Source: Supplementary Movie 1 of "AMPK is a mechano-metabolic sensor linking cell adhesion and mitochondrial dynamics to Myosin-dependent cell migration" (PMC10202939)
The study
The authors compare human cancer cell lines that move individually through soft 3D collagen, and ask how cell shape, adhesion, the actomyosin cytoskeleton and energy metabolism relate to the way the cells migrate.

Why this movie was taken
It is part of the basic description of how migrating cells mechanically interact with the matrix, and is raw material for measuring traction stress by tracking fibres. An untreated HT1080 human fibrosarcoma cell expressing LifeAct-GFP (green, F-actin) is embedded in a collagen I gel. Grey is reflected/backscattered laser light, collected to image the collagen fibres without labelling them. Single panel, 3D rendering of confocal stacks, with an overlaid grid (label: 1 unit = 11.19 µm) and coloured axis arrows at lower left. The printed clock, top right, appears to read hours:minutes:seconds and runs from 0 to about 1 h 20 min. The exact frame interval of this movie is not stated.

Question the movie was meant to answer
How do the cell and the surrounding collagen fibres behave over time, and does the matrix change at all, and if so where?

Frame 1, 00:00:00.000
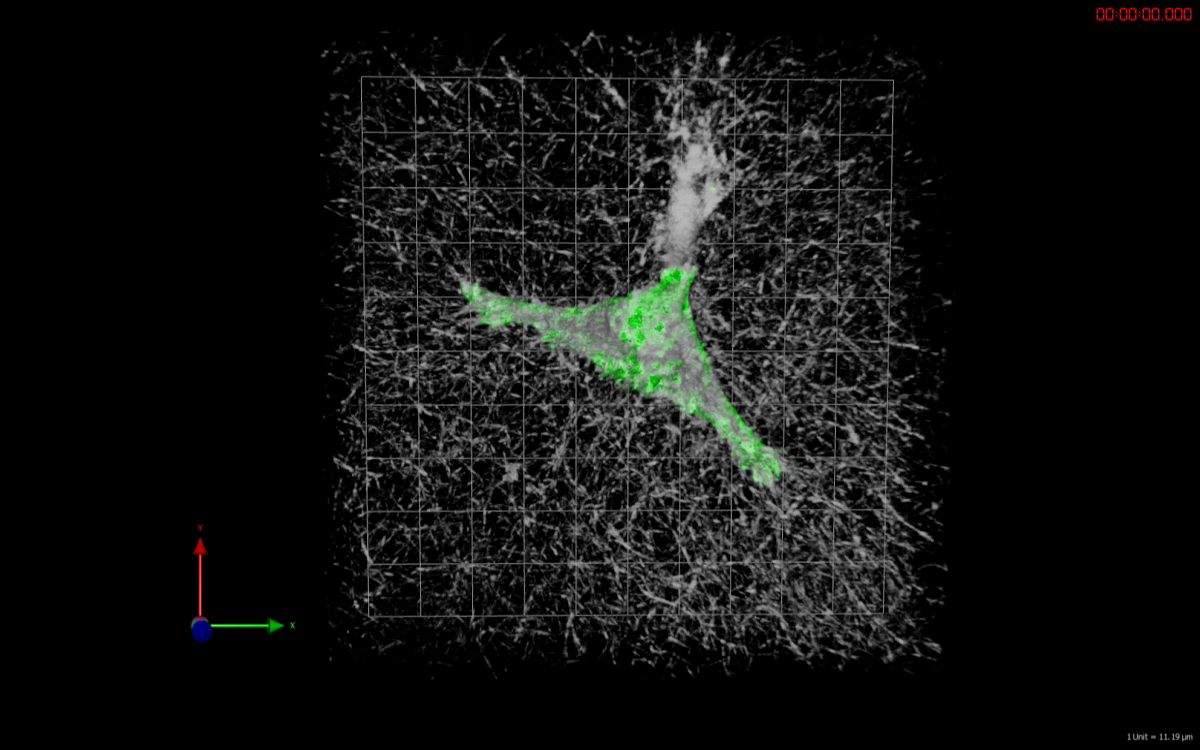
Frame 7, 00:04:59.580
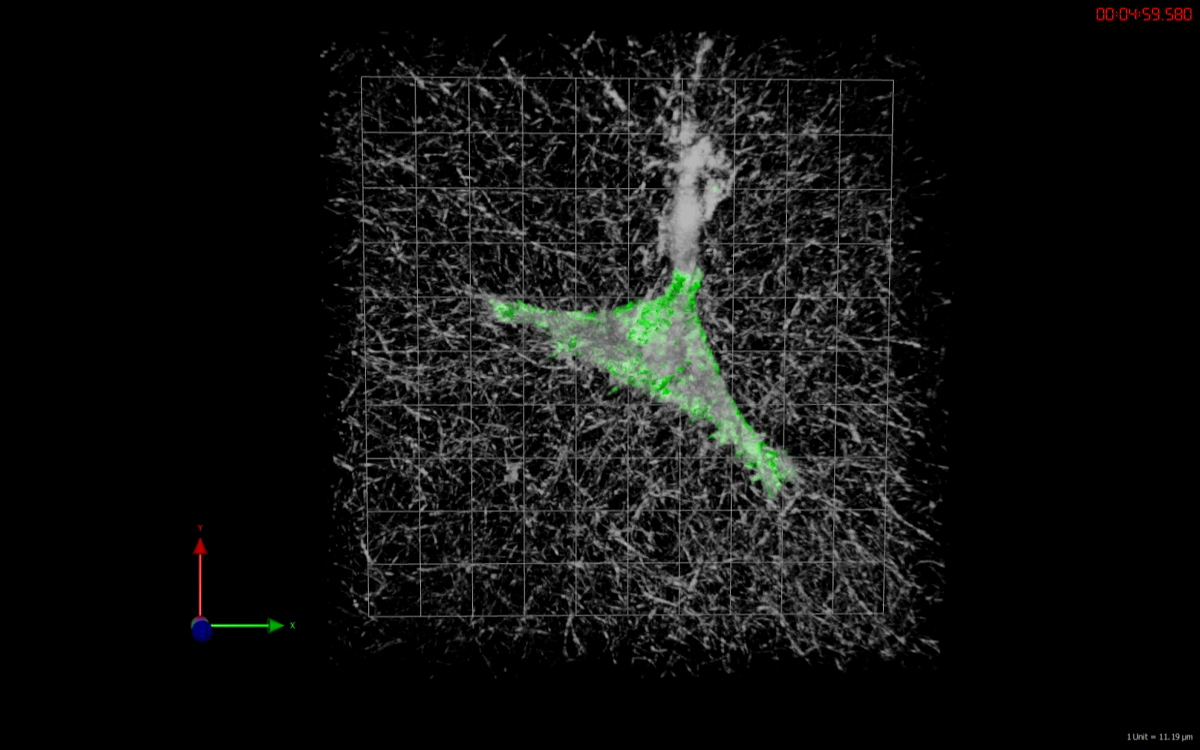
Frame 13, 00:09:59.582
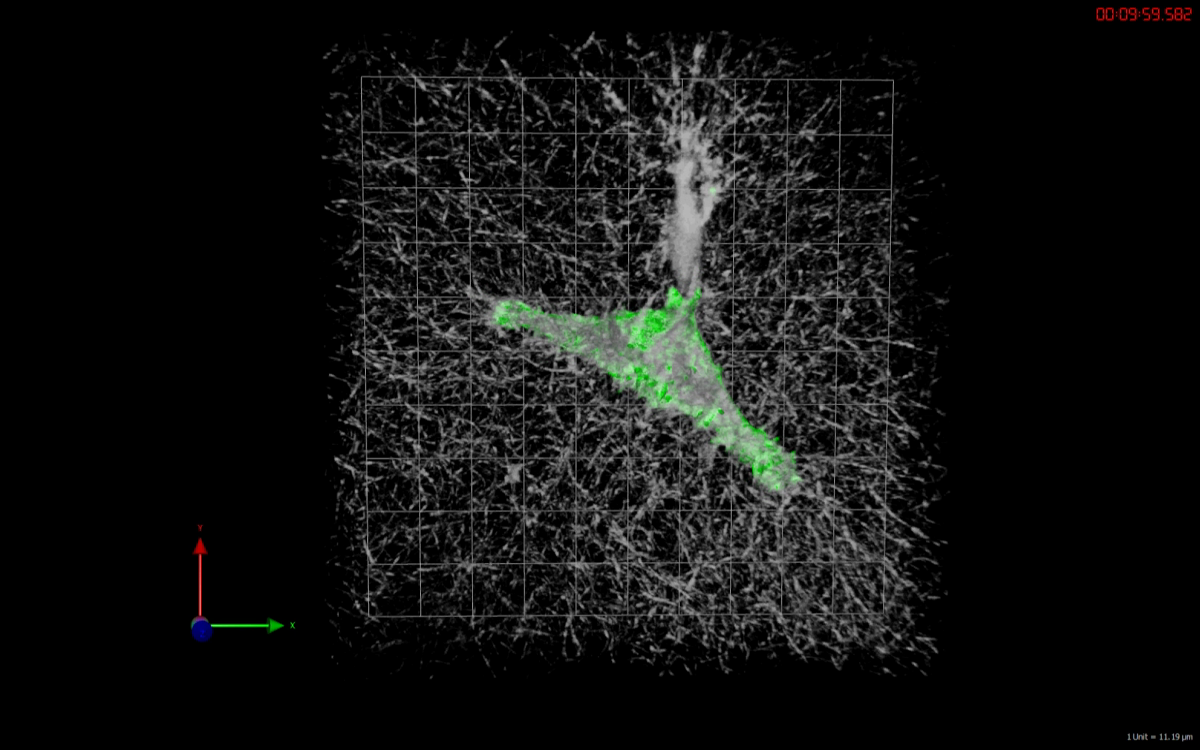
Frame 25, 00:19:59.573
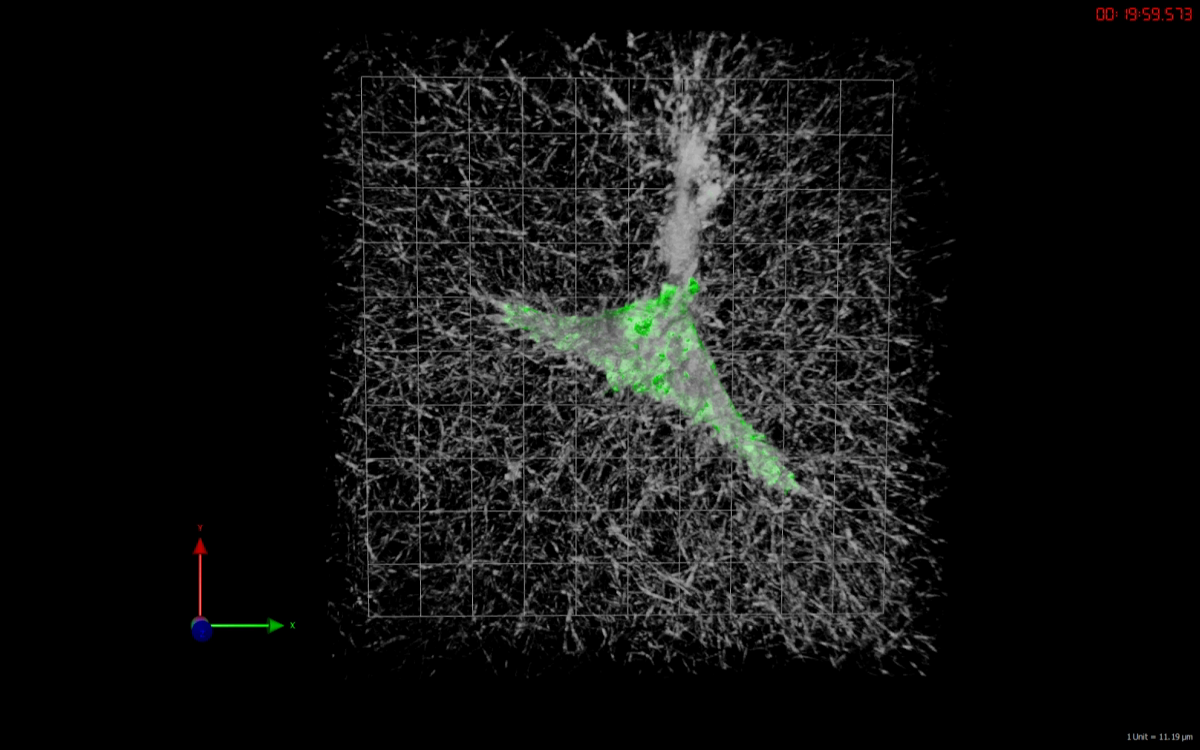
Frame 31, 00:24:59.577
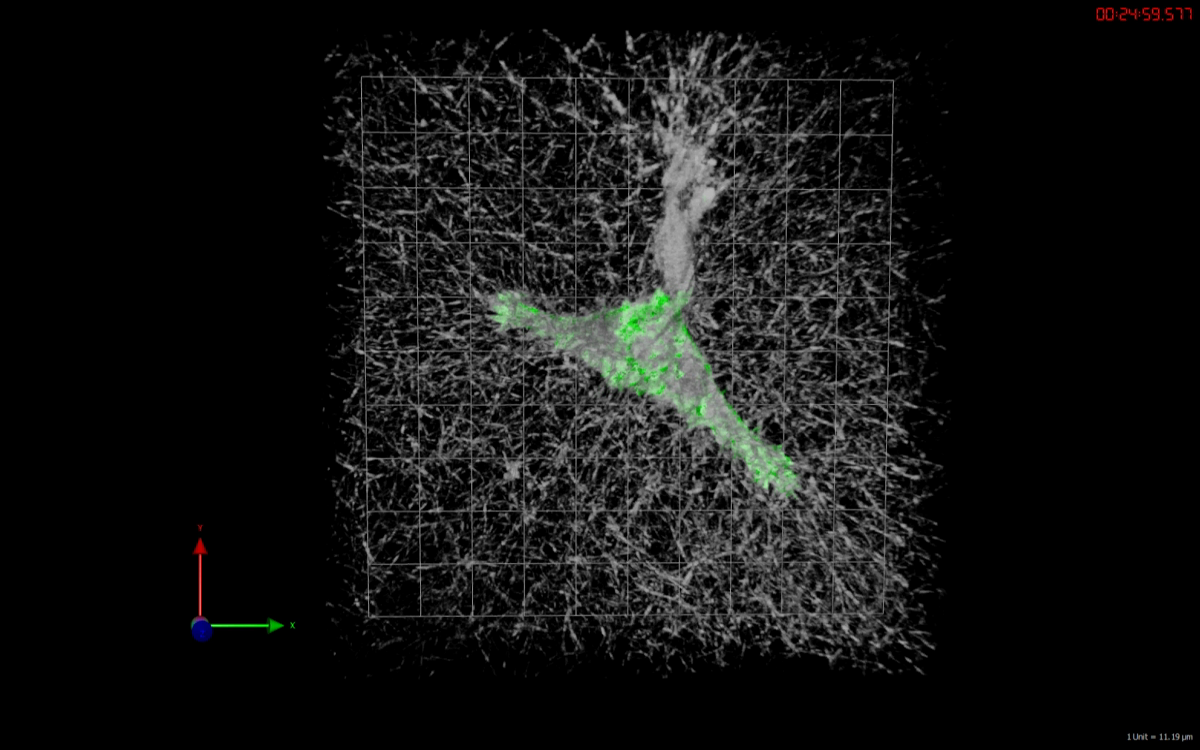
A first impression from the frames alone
The smooth inner band may contain a LifeAct-poor cell process as well as collagen. Seen: the inner band has a smooth, almost structureless backscatter that resembles the cell body more than the fibrillar gel, swells near its base around 45 to 50 min, and between 70 and 75 min is replaced by a few thin strands plus a dense LifeAct-poor base continuous with the body. Inference: packed collagen that only moved should reappear elsewhere, so loss of the smooth material could be withdrawal of an F-actin-poor tail that had run inside a collagen sheath. If so, the failure may be tail retraction or rupture, and reflection intensity here would overstate collagen compaction. Dense unresolved fibres, a change of orientation or a depth shift remain possible.

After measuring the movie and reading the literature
Tense band beside a tumour cell snaps
In one filmed cancer cell, a bright, smooth band joining it to its collagen thins for about 20 minutes and then gives way, its far half springing away; the pictures cannot show whether an actin-poor tail of the cell lay inside it.

The test that would decide the first reader's question, a membrane dye or labelled collagen in raw stacks, is not available. What follows rests on one cell and one event.

An HT1080 cell has two LifeAct-rich arms and, at its third corner, a bright grey band without obvious LifeAct that fans into collagen. The first reader suggested that the smooth inner part is a cell tail.

The description is right. The movie holds 17 time points. The inner band is nearly structureless, widens from 49 to 69-75 pixels at 40-50 minutes, and shrinks to thin strands by 75 minutes. One correction: its signal starts to fall at about 55 minutes and is down by a third by 70 minutes, before the break.

The break itself is clear. Between 70 and 75 minutes, 24 of 24 outer tiles jump 13-22 pixels away from the cell, after moving at most one pixel in the previous step, while the background hardly moves. The outer band was therefore matrix under tension. Movement of the near side toward the cell is less certain: it lies within noise at the break and is inconsistent among tiles afterwards, although the authors' own vectors point that way. The base also changes depth while the outer band does not.

The smoothness does not reveal what the inner part was. At equal brightness, the inner band, a true cell arm and the fibrous outer band have overlapping texture. At time zero, when fluorescence is strongest, there is no green next to the corner. Both points weaken the tail reading. Other results keep it open. The left arm, a known cell process, gives the same loss of smooth reflection when it withdraws, and in one of three places its reflection outlasted its displayed LifeAct, though bleaching could explain that because displayed green falls almost threefold. A single LifeAct speck lies in the clump from the start and fades. A simulated pile of gel did not reach the band's brightness, and the lost signal is only partly matched by gain at the base.

Taut collagen giving way is the best explanation (about 65%); a sizeable LifeAct-poor tail is possible (15-18%). What failed, and why, is untested.

The paper shows this cell in Supplementary Fig. 1d and its movies, but no passage found discusses the band. Stretch, recoil and LifeAct remnants in matrix, including collagen, are known from PMC6414652. What remains is one more example and a caution: smooth reflection near a cell does not by itself tell cell from collagen.

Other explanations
1. LifeAct-poor cell tail of substantial volume in a collagen sheath, withdrawn or torn (first reader), about 18%. For: left arm control shows a withdrawing cell arm gives this same loss of smooth signal; in 1 of 3 left-arm boxes the grey stays at 109 with LifeAct nearly gone (42 to 2.4 at 40 min), so smooth reflection can outlast displayed LifeAct; two strands with a darker centre at 75 min; dim haze and one speck. Against: 0% green next to the corner at 0 min; smoothness is not specific; haze is intermittent and no stronger than at some other edges; displayed green area falls 13,149 to 4,661 px, so 'LifeAct-poor' late in the movie, including that left-arm box, may be bleaching plus display threshold.
2. Fibres tilting or shifting in depth as the main cause of the loss, about 8%. For: base hue shifts; vertical fibrils are backscatter-negative (source Methods). Against: outer band keeps its depth colour and recoils sideways.
3. Local proteolytic cutting, about 4%; fits gradual loss before the break; not tested.
4. Other or mixed causes, about 5%.
5. Focus drift, bleaching of reflection or spliced frames: excluded as main cause (gel 76-82 throughout, small background motion).

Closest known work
NEAREST: PMC6414652 (passages opened): cells stretch fibre matrix, trailing-edge failure gives sudden matrix recoil, LifeAct-GFP and paxillin puncta stay tethered; also seen for 3T3 cells in fluorescent 1 mg/ml collagen; HT1080 used this mode in synthetic fibres. Same: slow loading, abrupt recoil, LifeAct speck in matrix. Differs: our speck predates the break, no leap of the cell is seen, matrix is label-free. Left as new: one HT1080 example in collagen, and the caution that smooth reflection near a cell does not separate cell from collagen.
PMC9098560 (passages opened): reflection plus actin-GFP imaging of bladder cancer cells; fibres relax away after rear detachment.
PMC4909212 (passages opened): reflection traction microscopy; fibres blurred along z (FWHM 5.3 um), vertical fibres missed.
PMC3534040 (passages opened): carcinoma protrusions in collagen with central microtubule bundles and few stress fibres but peripheral actin, so a dim tail is plausible, an actin-free one less so.
PMC5893312 (abstract only): microtubule-core protrusions surrounded by cortical actin.

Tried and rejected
Smoothness as a cell marker: failed, since at matched brightness inner band, cell arm and fibrous outer band overlap. Simulated dense gel: never reached the band's brightness, and the real outer band is smoother than it, so it is not evidence for a cell. Mass balance: partial only. Haze test: inconclusive. Inward motion of the near side: within noise at 70-75 min, suggestive but inconsistent at 75-80. Left arm as positive control: the method detects a real arm withdrawal, but collagen dispersal would look alike. Band columns and green kymograph in checks used a wrong x range and were redone. Movie 2 automatic green count was contaminated by arrows. A search for reflection overstating collagen near cells found nothing relevant.

